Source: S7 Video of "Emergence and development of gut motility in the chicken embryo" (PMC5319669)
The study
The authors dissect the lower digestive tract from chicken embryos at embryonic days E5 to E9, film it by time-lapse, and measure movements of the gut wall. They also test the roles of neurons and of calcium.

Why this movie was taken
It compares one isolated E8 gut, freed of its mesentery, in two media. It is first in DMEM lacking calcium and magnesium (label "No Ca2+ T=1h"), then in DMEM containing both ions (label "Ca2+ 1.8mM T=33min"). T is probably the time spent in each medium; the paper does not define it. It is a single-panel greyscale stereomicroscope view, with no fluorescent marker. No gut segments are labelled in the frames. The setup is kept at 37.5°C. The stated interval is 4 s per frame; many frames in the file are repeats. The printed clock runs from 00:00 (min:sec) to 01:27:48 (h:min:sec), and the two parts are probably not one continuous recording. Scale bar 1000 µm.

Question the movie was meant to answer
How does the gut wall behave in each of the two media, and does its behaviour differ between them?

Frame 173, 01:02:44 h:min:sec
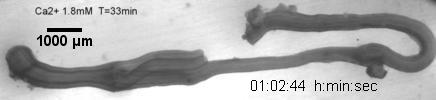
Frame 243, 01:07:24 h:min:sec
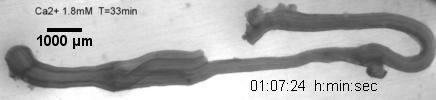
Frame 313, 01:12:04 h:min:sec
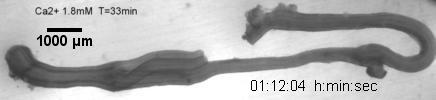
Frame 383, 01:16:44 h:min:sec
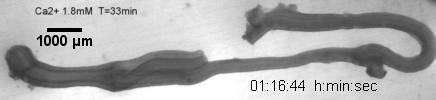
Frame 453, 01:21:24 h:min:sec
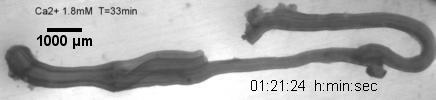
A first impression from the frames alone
Small fast hindgut ripples run from the cloacal end toward the caeca. Seen, from the dense frames described in the notes: the hindgut beats about twice a minute by only 2 to 3%, faster than the ileum or mid-jejunum, with ripples moving mostly from the cloacal side to the caeca. Established: adult birds use reverse peristalsis in the lower bowel to carry urine from the cloaca toward the caeca. Inference: an early muscle-driven bias toward mouthward conduction may exist at E8, before mature neural control. A cut cloacal end acting as a fast pacing site is an equally simple explanation.

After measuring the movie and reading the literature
Embryonic chick hindgut ripples run toward the caeca
In this eight-day chick embryo gut the hindgut ripples about twice a minute, mostly from its tail end toward the caeca, but the source paper already describes headward waves from the hindgut, and only two of the five guts measured show this direction consistently.

Causal tests are missing: nobody moved the cut, kept the cloaca intact or blocked nerves in these E8 guts. What follows is direction and rate in one gut per movie.

The hindgut ripples are real. In this gut the diameter falls by about 2% at 35 mHz near the cloaca and 27 mHz near the caeca, against 12-14 mHz in the ileum and 16-20 mHz in the jejunum. Waves run toward the caeca in 28 of 31 one-minute windows in the distal half and 30 of 31 in the proximal half, above the highest value in a noise null. After about frame 190 each edge alone agrees. Some bending is mixed in: the edges move clearly oppositely at only 2 of 7 sites and together at one. Single waves crossing the whole hindgut are not shown.

The reading as an early mouthward bias is not supported. Two of five guts, both E8, run consistently toward the caeca; the E7 and E9 guts are mixed; the cultured hindgut without neurons runs the other way in every window. Within this gut, the distal half first ran mostly toward the cloaca, clear in diameter but weak in single edges. At E12, published hindgut waves run toward the cloaca, with or without the cloaca attached. A preference restricted to E8 is not excluded, since both E8 guts agree.

I favour muscle that conducts both ways, with direction following the position of the leading source, at about 0.6. That is inference. The simple rule that the fastest site leads failed: early on, the distal half was already faster while its waves ran toward the cloaca, and the rate gradient is inconsistent in S5 and absent in S4, S6 and S11. A cut-end pacemaker remains possible, though the cultured hindgut argues against it. Passive pulling by the ileum is unlikely: rates differ and there is no phase locking.

The source paper already names the hindgut as a wave generator at E6-E8, sending a long wave headward and a short one toward the cloaca, plots E8 frequencies up to about 34 mHz, and discusses the odd direction. Left over is a source near the cloacal end and its apparent shift within one recording, possibly an effect of calcium return. Drifting origins are expected from the author's later midgut model. The finding is largely ordinary.

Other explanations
1) Mouthward bias at E8 as a forerunner of adult reverse peristalsis. For: 2 of 2 E8 guts orad. Against: early distal waves toward the cloaca in S7, E7 and E9 mixed and S11 opposite, aboral hindgut waves at E12 in PMC8874353. No evidence here links it to the adult function. ~0.12.
2) Cut cloacal end as pacing site. For: late S7 and S5 waves come from that side. Against: early S7 directions diverge from mid-hindgut; S11, cut at both ends, runs the other way; at E12 removing the cloaca left the direction unchanged. Not tested at E8. ~0.15.
3) Passive movement or bending. For: edge motion is clearly opposite at only 2 of 7 sites and shared at x~72. Against: each edge alone carries a travelling wave; hindgut rate is about double the ileum's, with no phase locking (0.09-0.23, p 0.26-0.79); nearly still late without Ca2+. ~0.05 as whole cause.
4) Recovery from Ca2+ deprivation. Against: S5, with no such treatment stated, is also orad. It could explain the S7 direction change; untested. ~0.08.

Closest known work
Nearest: PMC5319669 (opened), the source paper: headward hindgut waves from a mid-hindgut source, frequency up to ~34 mHz at E8. Left as new: only the cloacal-end source in late S7 and in S5, and the direction change in S7.
PMC8874353 (opened): E12 hindgut waves unidirectional and aboral, with or without the cloaca; E8 hindgut and cloaca contract independently; no E8 hindgut direction in the passages read.
PMC9465477 (opened): nerve-free model in which midgut wave origins appear, persist and drift.
PMC10245550 (opened, passages): light-induced E12 hindgut waves spread both ways.
PMC8866718 (abstract opening only): urine reflux from cloaca to caeca in grown chickens.
PMC11903454 (abstract opening only): caecal wave origins and suppressed latent rhythms.
PMC6826228: not in the open collection.

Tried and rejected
Intensity kymograph of the main hindgut: too noisy. Long-range lag: ambiguous and weakly correlated, so it does not show single waves crossing the whole hindgut. First ileum box: clock text, redone in a check. Two-to-one driving of the ileum: suggested by ~27 against ~13 mHz, but cycles per ileal wave run from ~1 to ~3 with no phase locking. First Ca2+-free noise figure (0.97-1.06% without, 0.79-1.15% with Ca2+) showed no difference; it mixed frame intervals, with slow widening at the start a likely contributor, and was replaced by matched 60-s differences. 'Fastest site leads' as the rule for direction: contradicted by early S7 rates, withdrawn.

